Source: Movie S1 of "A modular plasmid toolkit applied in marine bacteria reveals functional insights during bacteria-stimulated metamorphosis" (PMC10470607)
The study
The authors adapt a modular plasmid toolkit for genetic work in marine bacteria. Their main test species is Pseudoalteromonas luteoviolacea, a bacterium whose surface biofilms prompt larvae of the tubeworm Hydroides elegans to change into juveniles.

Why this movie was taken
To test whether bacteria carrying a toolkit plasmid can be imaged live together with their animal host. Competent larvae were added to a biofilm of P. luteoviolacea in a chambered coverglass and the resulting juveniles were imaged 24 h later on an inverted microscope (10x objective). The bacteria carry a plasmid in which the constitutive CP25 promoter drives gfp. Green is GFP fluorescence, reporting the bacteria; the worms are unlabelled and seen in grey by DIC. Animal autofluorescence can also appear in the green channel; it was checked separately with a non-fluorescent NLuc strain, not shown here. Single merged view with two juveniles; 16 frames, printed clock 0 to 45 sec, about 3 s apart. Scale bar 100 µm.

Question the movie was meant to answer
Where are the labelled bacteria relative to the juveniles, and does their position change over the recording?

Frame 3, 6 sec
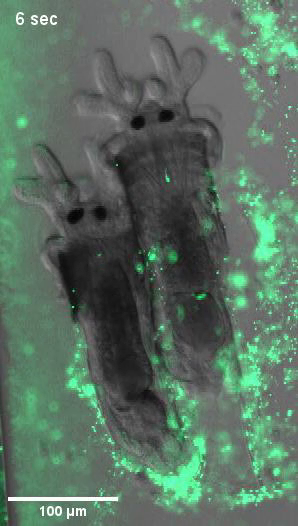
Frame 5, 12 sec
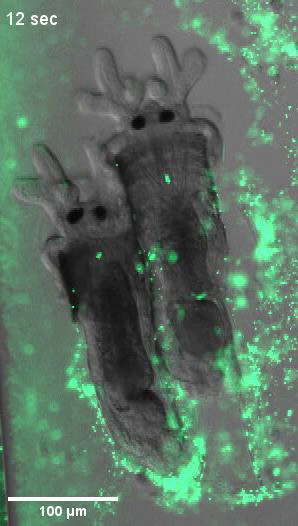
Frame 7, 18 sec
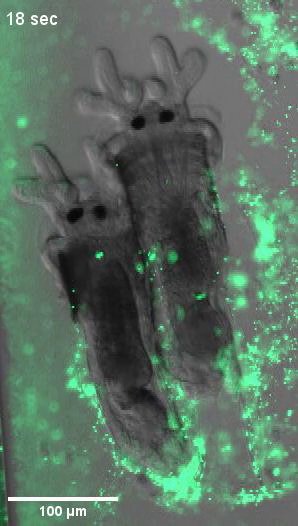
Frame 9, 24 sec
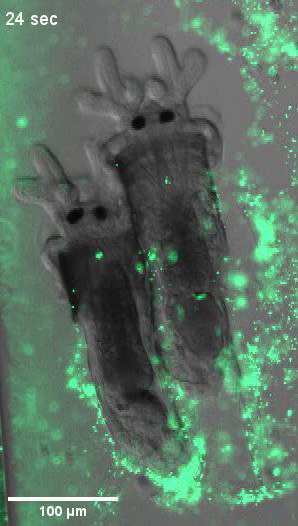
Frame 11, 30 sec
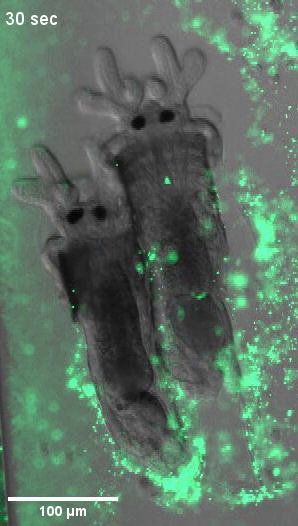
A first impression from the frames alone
The second juvenile fills and empties the same site on its own schedule. Seen: a spot appears faintly at 6 s, grows in place to 27 s and is gone by 30 s. It stays absent to 42 s, with a faint trace at 45 s. The neighbour's spot empties at different times and is full while this one is empty. Inference: the timing is set within each animal rather than by a shared disturbance such as stage drift, illumination or a flow pulse. After emptying, this animal stays empty for at least 12 s, whereas the neighbour has visible signal again 3 s after its first loss. The pause before refilling may therefore vary, perhaps with local food supply or feeding state.

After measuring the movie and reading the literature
Two neighbouring worms lose swallowed bacteria at different moments
In one 45-second movie, two side-by-side baby tubeworms each gather glowing bacteria at one spot in the throat region and lose them abruptly, three losses in all and none at the same moment, so nothing that hit the whole picture explains the losses, but what sets the timing was not tested.

What could not be tested comes first. With two animals and three losses, this movie cannot show that timing is set inside each animal, that pauses vary, or that food or feeding state matters. A single lower loss placed at random would miss both upper losses 13 times in 15. I also could not see bacteria travel further back after any of the three losses, nor a body contraction specific to a loss.

What is seen is simple. Two one-day-old Hydroides juveniles lie side by side in GFP-labelled bacteria, each with one green spot on the midline behind the eyespots. In the lower-left animal the spot grows in place from 6 s, is brightest at 27 s and is gone at 30 s. In the upper animal signal is lost at 15-18 s and 39-42 s, with a refill between. None of the three losses is shared. The picture does not drift, its brightness is steady, and no fall is common to the other green spots. One variable spot did fall with the lower loss while another rose. Grey-image sharpness around the sites does not drop at the losses, although a small deliberate blur would have been detected. A disturbance of the whole picture is therefore excluded as the cause.

The reader's details need correcting. Weak specks appear at the lower site at 33 s and 39 s, at the edge of detection. The animals are in opposite states only from 30 to 39 s; both are empty at 42 s. The upper animal's quick return followed an incomplete loss, so it is not a fair comparison of pauses. The movie ends before the lower animal refills, and display clipping makes the full level unreliable.

Swallowing is the likely cause. Before three of three losses the signal is at its most rearward for that cycle, by steps larger than any of 105 seen in static spots. But similar rearward steps also occur at the sites without a loss, and the lower animal's shift is small. This supports swallowing without proving it.

The source paper already reports bacteria collecting in the pharynx and moving toward the gut, and Fig. 3C shows both spots. Figs 1 and 4 and the supplement text add nothing on this. Per-animal pharynx activity is known in Platynereis, and fill-and-empty cycles in flies. What remains is a time course for these two animals and one interval of about 24 s. That two neighbours swallow at different moments is expected.

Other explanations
1. Stage drift, focus, illumination or bleaching. Against: drift no more than 0.1 px, stable static spots, no sharpness loss at 3 of 3 losses with a working blur control, signal returns. For: one variable spot fell at 27->30 s. About 2%.
2. Flow pulse. A shared pulse is contradicted by 0 of 3 shared losses; a small current at each mouth is not excluded. About 5%.
3. Clump rejected forward, or turned or moved deeper inside a still animal. The rearward signal before losses argues against rejection, but no bolus was followed and movement deeper in the dark trunk is untested. About 13%.
4. Compression and clipping. Cannot make the gross fill and loss; limits plateau, flickers and pause length.
5. The pause contrast reflects completeness of clearing or irregular arrival of bacteria rather than a variable pause. The upper animal kept 17.8 units after its first loss; after a full one (4.3) it showed only 14.8 three seconds later; the lower went to 1.6 and then had specks. About 50% as the reason for the contrast.
6. Coupled timing. Losses at about 18, 30 and 42 s alternate evenly, so coupling is not excluded by 3 events. About 3%.

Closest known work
Nearest: PMC10470607 (source; opened): same movie, collection in the pharynx and movement toward the gut. Left as new: the per-animal time course (3 losses in 2 animals, none shared) and a rough 24 s interval between the two upper losses.
PMC4307165 (Platynereis postlarvae, MIP; opened in passages): pharynx extensions per minute and gut activity scored per animal (n = 60) and raised by a neuropeptide; differs in species, in the jawed muscular pharynx, and in not following one site filling and emptying with bacteria.
PMC11616994 (Drosophila cibarium; opened in passages): filling and emptying cycles, including incomplete emptying, with pump frequency reported as independent of feeding state; differs in being fast liquid pumping.
PMC8118285 (Hydroides settlement; opened in passages): shed cilia swept to the mouth and swallowed; no feeding rhythm in the passages read.
PMC9462848 (C. elegans pumping in many animals; listing only, not opened). Gosselin et al. on Hydroides fed bacteria: known only through the source's citation.

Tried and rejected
Green travelling rearward after a loss: 0 of 3 (uninformative without a positive control). DIC movement tied to losses: none specific. Common disturbance: not found. Local defocus: not found, with a working blur control. My first wording that the rearward stretch marks all losses was narrowed after a null test: it beats static spots 3 of 3, but similar steps occur at the sites without a loss. Fill rates 34 and 29 units per frame look alike but are one rise each and clipped. Even 12 s spacing of losses not treated as a finding. Low frame-to-frame correlation (r = -0.06) from 15 steps is weak evidence of independence. The first script failed on an import and was rerun.

